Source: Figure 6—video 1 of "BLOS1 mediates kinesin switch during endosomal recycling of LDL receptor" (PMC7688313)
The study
The authors ask how the LDL receptor is returned to the plasma membrane in liver cells, and what the protein BLOS1 and microtubule motors of the kinesin-2 and kinesin-3 families do in the transport of recycling endosomes.

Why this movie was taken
To compare the motion of recycling endosomes with and without KIF3A, a common subunit of kinesin-2 motors. Cultured human Hep G2 cells express RAB11A-GFP (grayscale), a marker of recycling endosomes. Left panel, control; right panel, stable KIF3A knockdown (KIF3A-KD) by shRNA. Live confocal imaging, one frame per second for 120 s; each panel has its own clock (min:s). In the last frame the left clock reads 00:00 and the right 01:59, so the panels probably play one after the other, and some frames are repeated. Coloured circles, trajectory lines and arrows were added by the authors to follow chosen vesicles. Scale bars 5 µm. The cell edge and nucleus are not labelled.

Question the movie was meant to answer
How do individual recycling endosomes move over time in control and KIF3A-KD cells, and does their motion differ?

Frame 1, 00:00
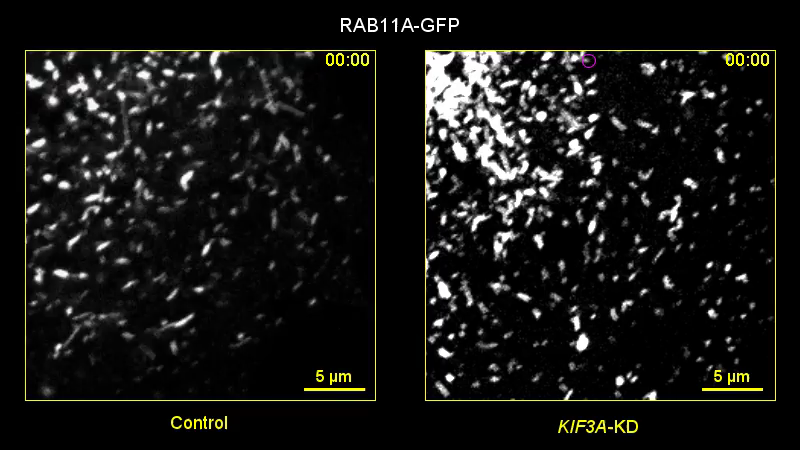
Hep G2 liver cells take up LDL with its receptor, release the LDL inside endosomes, and send the receptor back to the surface to be used again. Part of that return runs through recycling endosomes, which the small GTPase RAB11A marks and helps direct, so each RAB11A-GFP spot or short rod is probably one such carrier or a small group of them. From other work, these carriers ride microtubules: kinesins generally pull toward the plus ends, usually near the cell edge, while dynein pulls inward, so one vesicle can run, pause and reverse. KIF3A is a shared subunit of heterotrimeric kinesin-2, and its knockdown tests whether losing that motor weakens outward runs.

At the start, control carriers are dispersed through the cytoplasm, many of them elongated, with a few long, faint, thin processes that could be tubules drawn out along microtubules or carriers blurred by fast movement. In the KIF3A-KD cell, carriers crowd into a dense mass, possibly the recycling compartment near the nucleus, though many separate ones remain beyond it. That crowding would fit weaker outward transport, but the fields may cover different cell regions, and the saturated display exaggerates the mass. One frame cannot reveal motion; the authors have circled one vesicle beyond the mass to follow.

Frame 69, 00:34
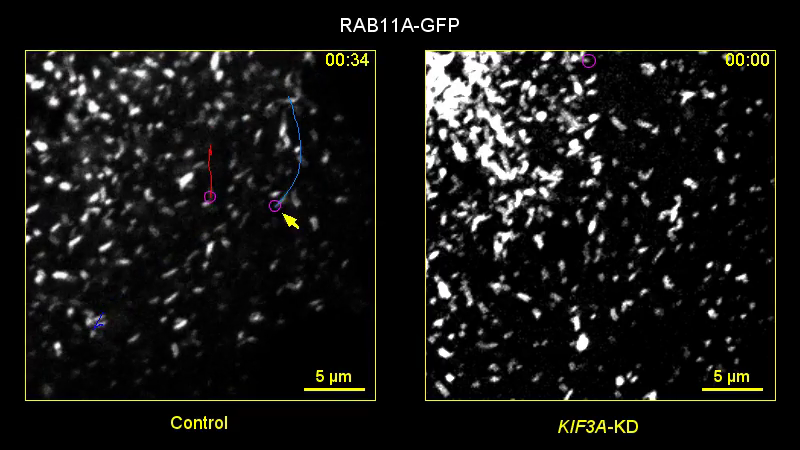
Control recycling endosomes alternate between slow or back-and-forth phases and fast, directed runs, as expected for carriers that engage microtubule motors intermittently. The first tracked vesicle creeps at about 0.4 µm/s until 00:08, then runs at roughly 1.3 µm/s on average, with bursts near 1.8 µm/s, along a smooth arc, covering nearly 20 µm by 00:23. It then almost stops, its track shrinking to a small tangle, perhaps because its motors detached or it reached a tether or a microtubule crossing. A second follows another smooth curve at about 1 µm/s. A third dwells and reverses over less than a micrometre from 00:24, then runs about 5 µm in 5 s along its first heading, possibly as opposing motors give way to one direction. Both kinesins and dynein can reach these speeds, and without a marked cell edge the runs cannot be called outward.

Many carriers, including a large bright rod, barely move. The long processes persist and bend for about 12 s before most fade, favouring remodelling tubules over motion blur. The KIF3A-KD sequence is still held at 00:00, so it reveals nothing yet about motion.

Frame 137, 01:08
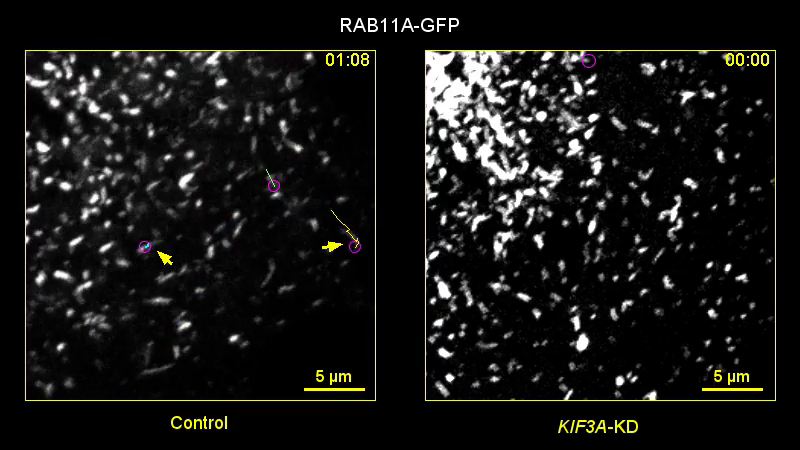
Control recycling endosomes keep switching between runs and pauses, and the vesicle following the long arc resumes its old heading after each pause. It stands nearly still from 00:34 to 00:37, covers about 8.5 µm by 00:46 at some 0.9 µm/s, pauses to 00:49, runs nearly 5 µm more at about 1.2 µm/s, then stays within about a micrometre from 00:53. Another carrier covers about 8 µm in 11 s along an almost straight path, then stays within about a micrometre from 00:57 to 01:08. Such stops suggest motor detachment, tethering or an obstacle on the microtubule; the label cannot separate these or show fusion.

A third carrier advances toward the sparsely populated, possibly peripheral, region in stop-and-go steps with small reversals, as if its attachment keeps slipping or opposing motors compete, which reconstituted vesicles carrying dynein and kinesin-3 do mainly during pauses (PMC10662051). The straight runner heads away from that region and the long arc runs roughly alongside it, so traffic here has no single direction; dynein may drive the inward run. The large bright rod still barely moves, so many carriers remain unengaged or anchored. KIF3A-KD motion is still not shown.

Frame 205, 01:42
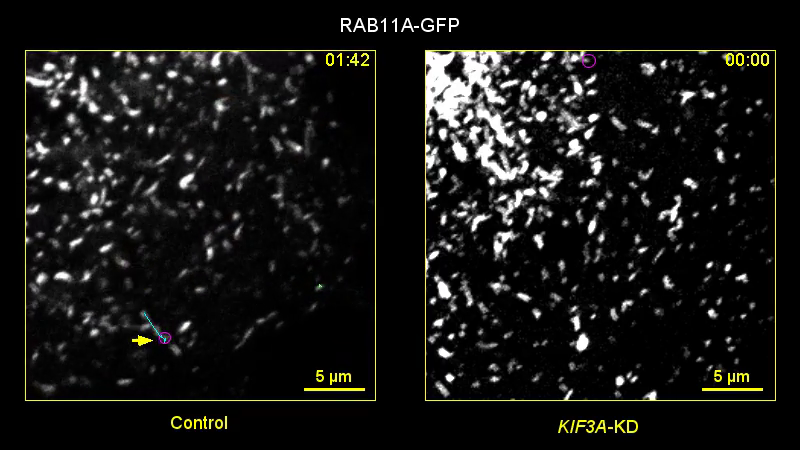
Pauses in the control cell prove reversible. The recycling endosome parked since 00:57 stays within about a micrometre until 01:27, leaves on a smooth curve and covers roughly 8 µm in 7 s, reaching nearly 2 µm/s, then parks again from 01:34. A stop of 30 s was therefore not permanent docking; its motors probably re-engaged, or a tether or obstacle released it.

Traffic now runs mostly toward the sparse, possibly peripheral, region. One carrier pauses from 01:14 to 01:17, then continues in almost the same direction for about 12 µm in 10 s, so the block or detachment did not change which motor won. Another runs at about 1 µm/s to the margin, then shuttles over 2–3 µm beside it, a short reversal suggesting opposing motors or a switch between microtubules. The stop-and-go carrier waits several seconds at the margin, then turns and runs about 5 µm alongside it. All three tracks then end, through fusion, focus loss or tracking limits. These runs fit kinesin transport, but microtubule polarity is unmarked.

A thin process near the lower margin lengthens to about 4 µm by 01:42, probably a tubule or aligned carriers. KIF3A-KD motion is still not shown.

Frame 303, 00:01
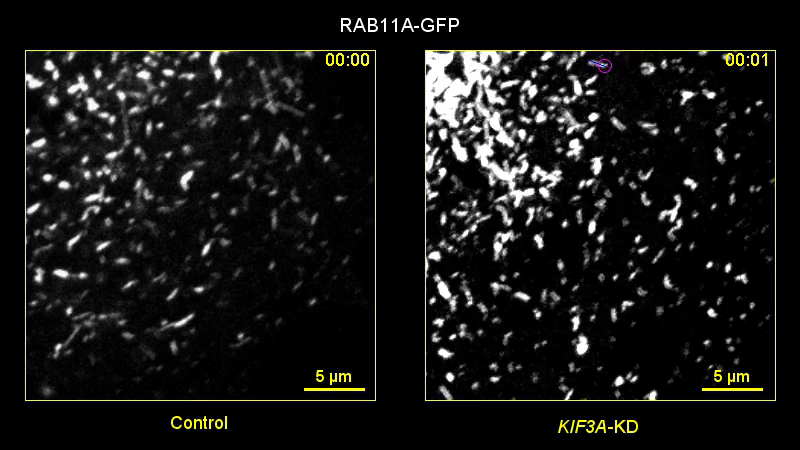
The paused control recycling endosome moves again, so its stop at 01:42 was another reversible one. By 01:50 it has covered nearly 4 µm toward the lower margin, averaging at least 0.5 µm/s, but the path ends in a sharp hook. That turn probably reflects a switch between microtubules or between opposing motors. The thin process near the margin breaks into shorter pieces by 01:59 while another lengthens nearer the cell interior, supporting continual tubule remodelling, although aligned carriers remain possible. The large bright rod stays put and carriers remain dispersed after two minutes, so frequent runs have not visibly redistributed the population.

The control sequence now returns to 00:00 and KIF3A-KD motion begins. Its circled carrier moves about 1.3 µm in the first second, away from the dense mass, matching fast control runs. KIF3A loss has therefore not abolished fast steps. Residual KIF3A, other kinesins or dynein could drive this one, but a single step says nothing about run length or persistence.

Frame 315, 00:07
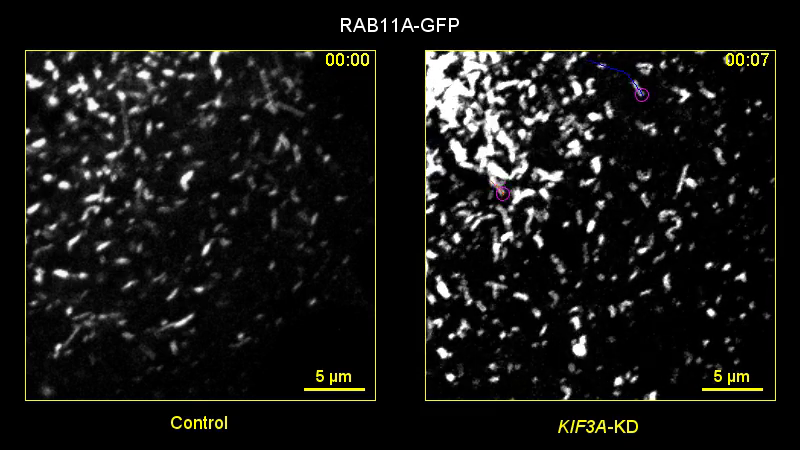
KIF3A-KD recycling endosomes can still sustain short directed runs, with the same run-and-pause character as in the control. The first carrier follows a bend away from the dense mass, moving about 1.7 µm and then 1.2 µm in successive seconds. It slows to about 0.5 µm/s, stops from 00:04 to 00:06, then advances another half micrometre along the same heading. Resuming without reversing suggests its motors re-engaged or a brief obstacle gave way. A second carrier, tracked from 00:05 at the edge of the mass, moves away from it at about 1 and then 0.5 µm/s, so the crowded region is not sealed off.

If the mass is perinuclear, these runs point outward; residual kinesin-2 or kinesin-3 could drive them, though dynein cannot be excluded. A branched structure farther out becomes a hook, with a thin rod nearby by 00:07, probably tubule remodelling or carriers separating. The mass itself persists. Two selected carriers cannot show whether long runs are rarer here.

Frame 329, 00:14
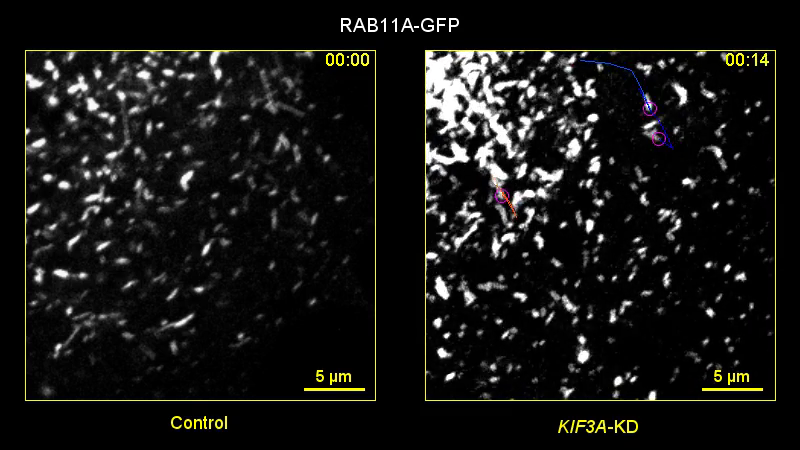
KIF3A-KD recycling endosomes still run quickly and over several micrometres, but two of the tracked runs now end in reversals. The first carrier moves another 5 µm or so from 00:07 to 00:12, reaching about 1.5 µm/s, stalls for a second, then doubles back obliquely by about 1 µm. A newly tracked carrier takes nearly the same bent route from 00:10, covering about 8 µm in 4 s. Two carriers sharing a path suggests a common microtubule or bundle, and this roughly 2 µm/s pace at least matches the fastest control run, which held about 1.7 µm/s over 4 s, so KIF3A depletion does not impose a general speed limit. Residual KIF3A, kinesin-3 or dynein could power it.

The carrier at the edge of the dense mass advances until 00:10, then retraces its line more than halfway by 00:13, probably because the opposing motor took over. Its departure is thus being undone and is not evidence of net escape. Whether reversals are commoner without KIF3A cannot be judged from three selected carriers.

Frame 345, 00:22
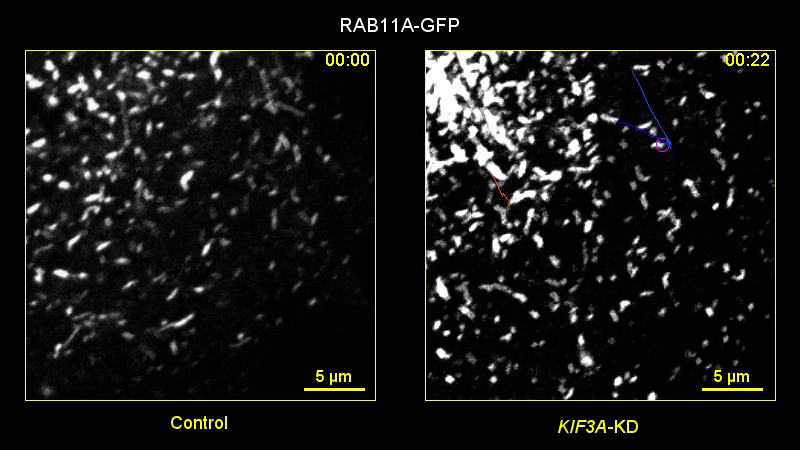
KIF3A-KD recycling endosomes keep switching direction without losing speed. The first carrier's doubling back becomes a real run: it covers about 3 µm from 00:14 to 00:16, at roughly 1.6 µm/s, along a new line toward the dense mass, then slows to under 0.5 µm/s before its tracking ends. Leaving on a different line suggests transfer to a crossing microtubule, with dynein a likely motor if the mass is perinuclear.

The second carrier runs about 3.5 µm in the opposite direction by 00:16, then shuttles within about a micrometre until 00:22, near where the first reversed. A shared stalling point suggests a microtubule end, crossing or obstacle rather than a defect of one carrier's motors. The third completes its return to the edge of the mass by 00:15–00:16, less than a micrometre from where it set out, so its outing gained nothing. Nearer the lower margin, short rods give way to a process of about 3.5 µm, either a tubule or aligned carriers.

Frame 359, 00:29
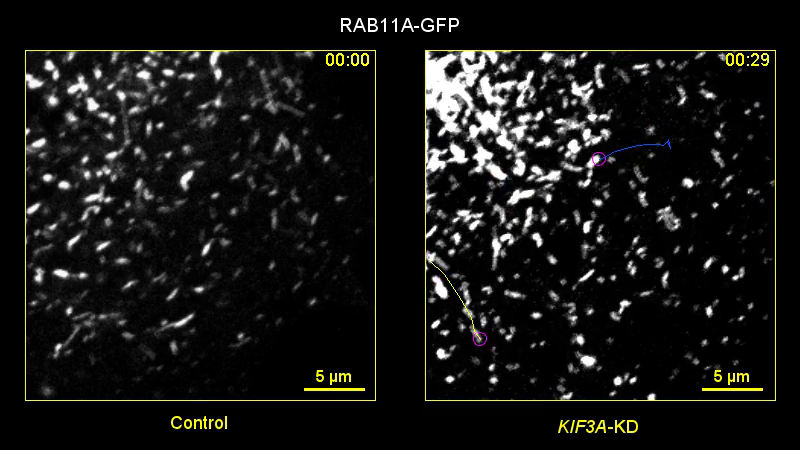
KIF3A-KD recycling endosomes still run fast in both directions. The second carrier ends its shuttling and curves back toward the dense mass, moving at about 0.9–1.3 µm/s until 00:26, slowing to about 0.4 µm/s by 00:28, then speeding up again. By 00:29 it has travelled over 5 µm to the edge of the crowded region. Like the first carrier, it leaves the shared stalling point on a new line, which favours a microtubule crossing over a simple end. If the mass is perinuclear, dynein is the likely motor, and slowing among packed carriers could reflect obstruction.

A newly tracked carrier, below the mass, goes the other way, toward the lower margin. It is picked up at 00:24 at the side edge of the imaged field, so its origin is unknown. It covers about 2 µm/s to 00:27, then slows to roughly 1 µm/s, with a smooth path of about 8 µm. Thus a second fast, persistent run survives knockdown, perhaps through kinesin-3 or residual kinesin-2. The mass persists, and the selected tracks cannot show how common such runs are.

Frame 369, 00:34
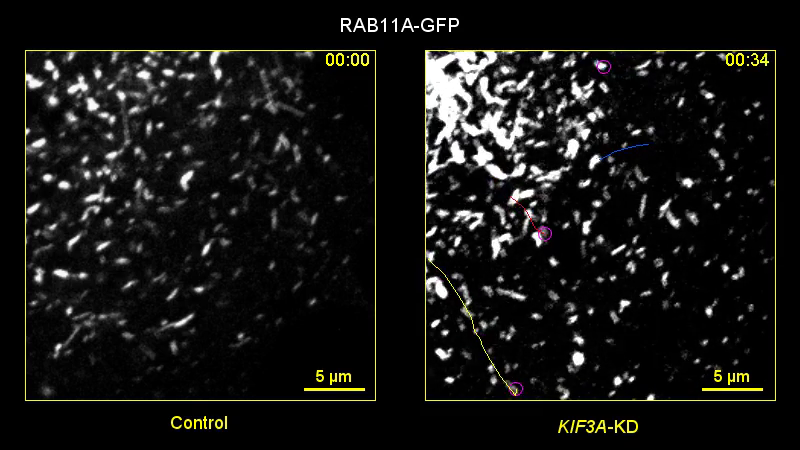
KIF3A-KD recycling endosomes keep making long runs away from the dense mass, with speed varying along one path. The carrier heading for the lower margin slows to about 0.6 µm/s at 00:30, then accelerates through 1.3 and 1.6 to about 2 µm/s by 00:33. Its path now totals roughly 13 µm, within the range of the long control runs. It then slips back about 0.4 µm, perhaps because an opposing motor briefly engaged, but the turn lies at the edge of the imaged field, so part of it may be unseen. Persistent transport therefore survives in at least this carrier; kinesin-3 or residual kinesin-2 could power it if the direction is outward.

A newly tracked carrier leaves the edge of the crowded region at 00:30 and covers about 4 µm in 4 s in uneven steps, possibly hindered by neighbours. Another, farther up, barely moves from 00:32, so engaged and idle carriers coexist. The second carrier's track ends where it meets the crowd: a curved strand of about 3 µm briefly appears there, then gives way to a short rod, consistent with a transient tubule or overlapping carriers.

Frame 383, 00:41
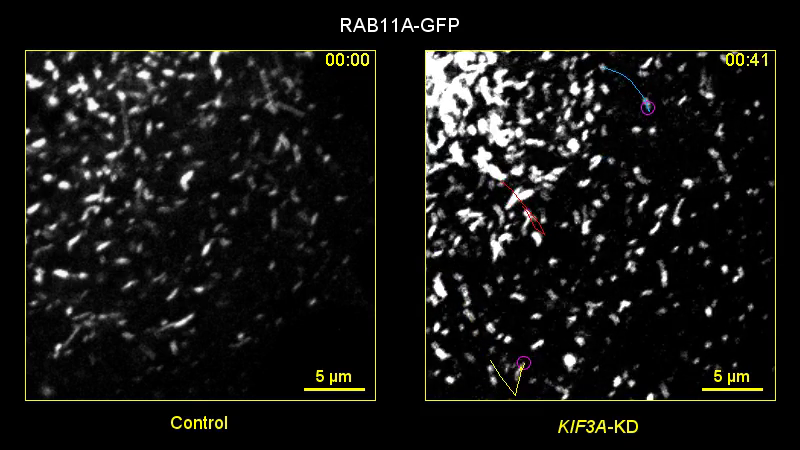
KIF3A-KD recycling endosomes near the dense mass again make outings that end back at it. The carrier that left its edge at 00:30 reverses at 00:34 and retraces almost the same line, at about 1 µm/s or slightly more to 00:38. It pauses for a second, then moves another 1.2 µm or so by 00:40, ending slightly beyond its starting point at the crowd, where tracking stops. Returning along nearly the same line suggests one microtubule or bundle, with the opposing motor taking over, probably dynein if the mass is perinuclear.

The upper carrier, idle until 00:34, switches into a fast run away from the mass, covering about 5 µm in 4 s along an arc, then stops from 00:38. Thus idle carriers can engage motors after knockdown.

The lower-margin carrier's slip becomes a real reversal, about 1 µm in the first second on a sharply different line, then mostly jitter. This suggests a switch of microtubule followed by weak engagement or tethering. These selected tracks cannot show whether returns are commoner without KIF3A.

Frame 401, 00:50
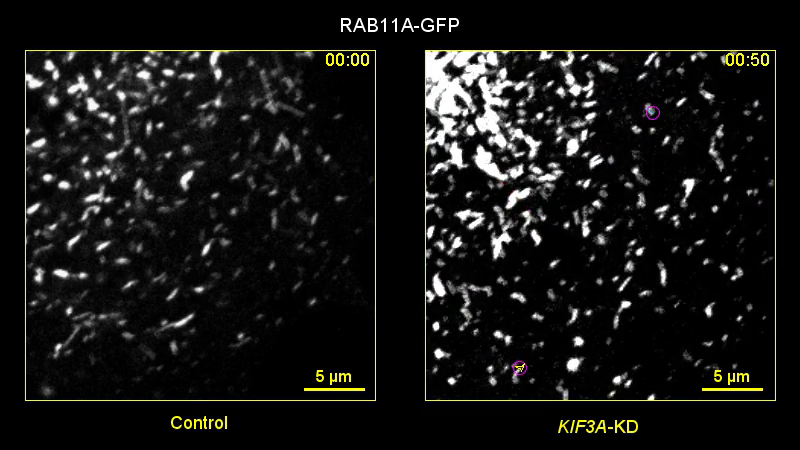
Both tracked KIF3A-KD recycling endosomes are now in a pause phase, each held within about a micrometre after a fast run. The upper carrier, stopped since 00:38, barely shifts until 00:49, then steps roughly 0.6 µm by 00:50, too little to call a new run. The lower-margin carrier only jitters after its reversal, its recent path reduced to a small tangle. Such confined wandering fits tethering, crowding, or motors that bind weakly or oppose each other; RAB11A-GFP cannot tell these apart or show whether either carrier has docked at the plasma membrane.

A control carrier stayed parked for about 30 s, from 00:57 to 01:27 of its own sequence, and then ran again, so stops of this length need not reflect KIF3A loss. The dense mass persists at its usual site. Below it, a branched process about 3.5 µm across appears by 00:50, either a remodelling tubule or overlapping carriers.

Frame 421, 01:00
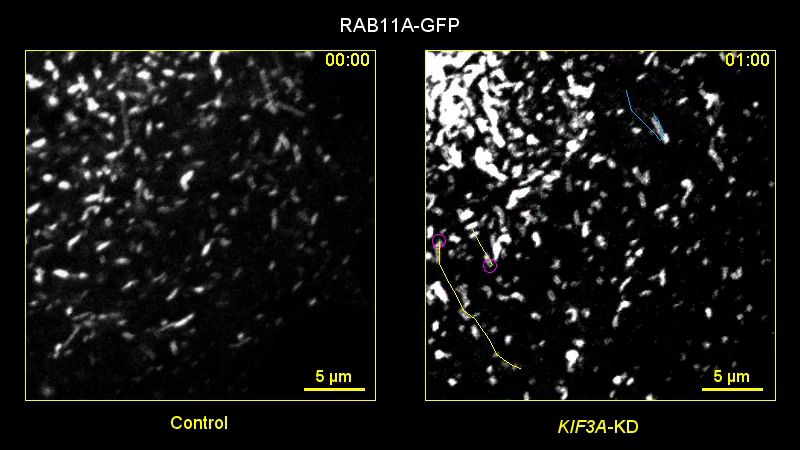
Long-paused KIF3A-KD recycling endosomes re-engage and run, so their pauses, as in the control, were not permanent docking. The lower-margin carrier escapes its tangle and covers about 13 µm by 01:00, mostly at 1–2 µm/s, heading back toward the level of the dense mass. It thus undoes much of its earlier run, despite fast, persistent movement. If the mass is perinuclear, dynein is the likely motor.

The upper carrier first moves about 2.5 µm farther from the mass, then reverses near 00:53 and returns about 5 µm along a separate, bent line by 00:57, where its tracking ends. That suggests a change of microtubule as well as of the winning motor. A third carrier, circled below the mass at 00:57, goes the other way, about 3 µm in 2 s, then almost stops.

Runs away from the mass therefore still occur, but several have been reversed. These selected tracks cannot show whether knockdown makes that commoner.

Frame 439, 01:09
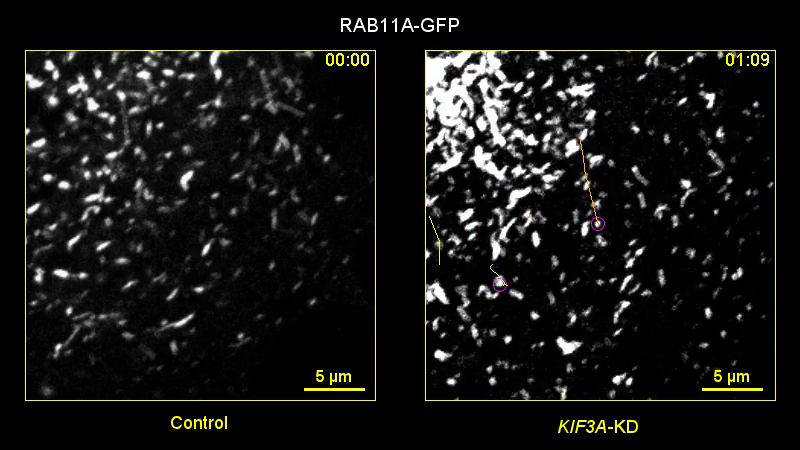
KIF3A-KD recycling endosomes still leave the crowded region on fast, straight runs, and one of the cleanest occurs here. A carrier picked up at the fringe of the mass at 01:02 covers about 7 µm in 5 s at roughly 1–1.7 µm/s, along a nearly straight line without visible reversal, then stands still from 01:07 to 01:09. That fits continuous engagement on one microtubule; if the mass is perinuclear, kinesin-3 or residual kinesin-2 could drive it. The stop is too short to tell a pause from tethering.

The carrier below the mass resumes its outing, moving about 1.1 µm by 01:02 and nearly 1 µm in the next second. It then stalls and shifts back by only about half a micrometre by 01:09, too slowly to tell weakly attached motors from the beginning of a return.

The former lower-margin carrier runs another 2 µm at about 1 µm/s and leaves the imaged field by 01:03, so its destination is unknown. Its long run was cut short by the view, not by a visible stop.

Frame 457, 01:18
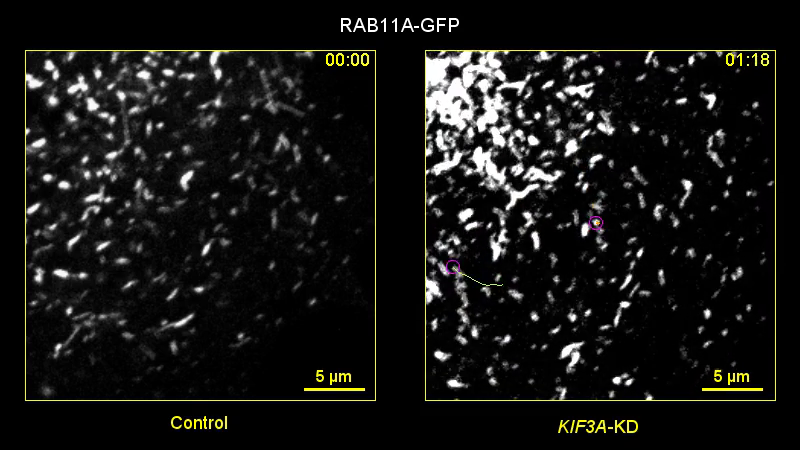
The KIF3A-KD recycling endosome below the dense mass now makes a slow, directed run, in the direction of its small backward shift. It covers a little over 4 µm by 01:18 along a smooth, gently bent line, averaging about 0.5 µm/s with one faster step near 0.9 µm/s around 01:15. It does not retrace its outward path, so it probably switched microtubules, and it ends only slightly closer to the mass, so dynein is a weak inference. The slow pace fits load, opposing motors or crowding, and control carriers showed similar speeds.

The carrier that ran straight from the fringe of the mass stays within a fraction of a micrometre, its trail shrinking to a dot by 01:17. Its stop is therefore a real pause of more than 10 s, and its outward displacement is so far retained. Tethering or motor detachment could hold it. Beside the moving carrier, a beaded strand of 4–5 µm extends toward the lower margin, either a tubule or aligned carriers.

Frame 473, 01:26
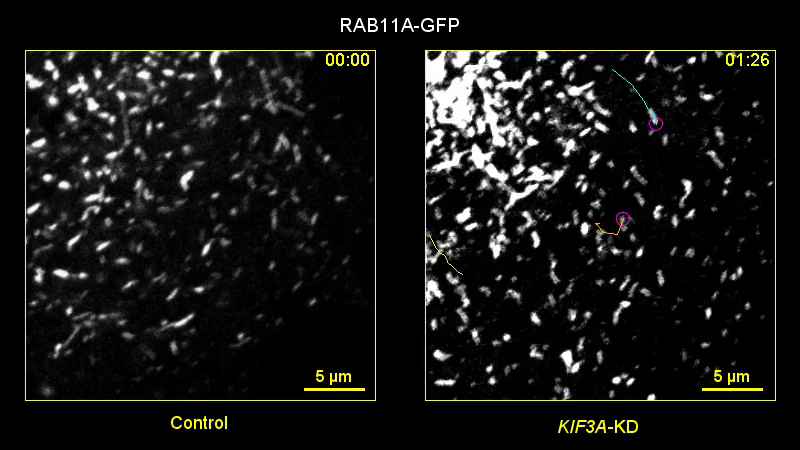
A KIF3A-KD recycling endosome ends a pause of about 16 s and runs again, so its stop after leaving the fringe of the mass was reversible too. It barely moves until 01:23, then takes steps of about 0.9, 1.2 and 1.3 µm, first farther out, then sideways and back upward in a tight hook, as if it transferred to a crossing microtubule. By 01:26 its outward displacement is kept and slightly extended.

A newly tracked rod, aligned with its path, leaves the area beside the mass at 01:19 along a smooth arc. It covers nearly 7 µm in 7 s, with one near-stall at 01:22 but no visible reversal; residual kinesin-2 or kinesin-3 could drive it if this is outward.

The slow carrier accelerates to about 1 µm/s by 01:24 and heads closer to the mass before reaching the field edge. That strengthens the case for dynein somewhat, but its destination is lost. Under the mass, a branched process of about 5 µm persists for 8 s, favouring a tubule over chance overlap.

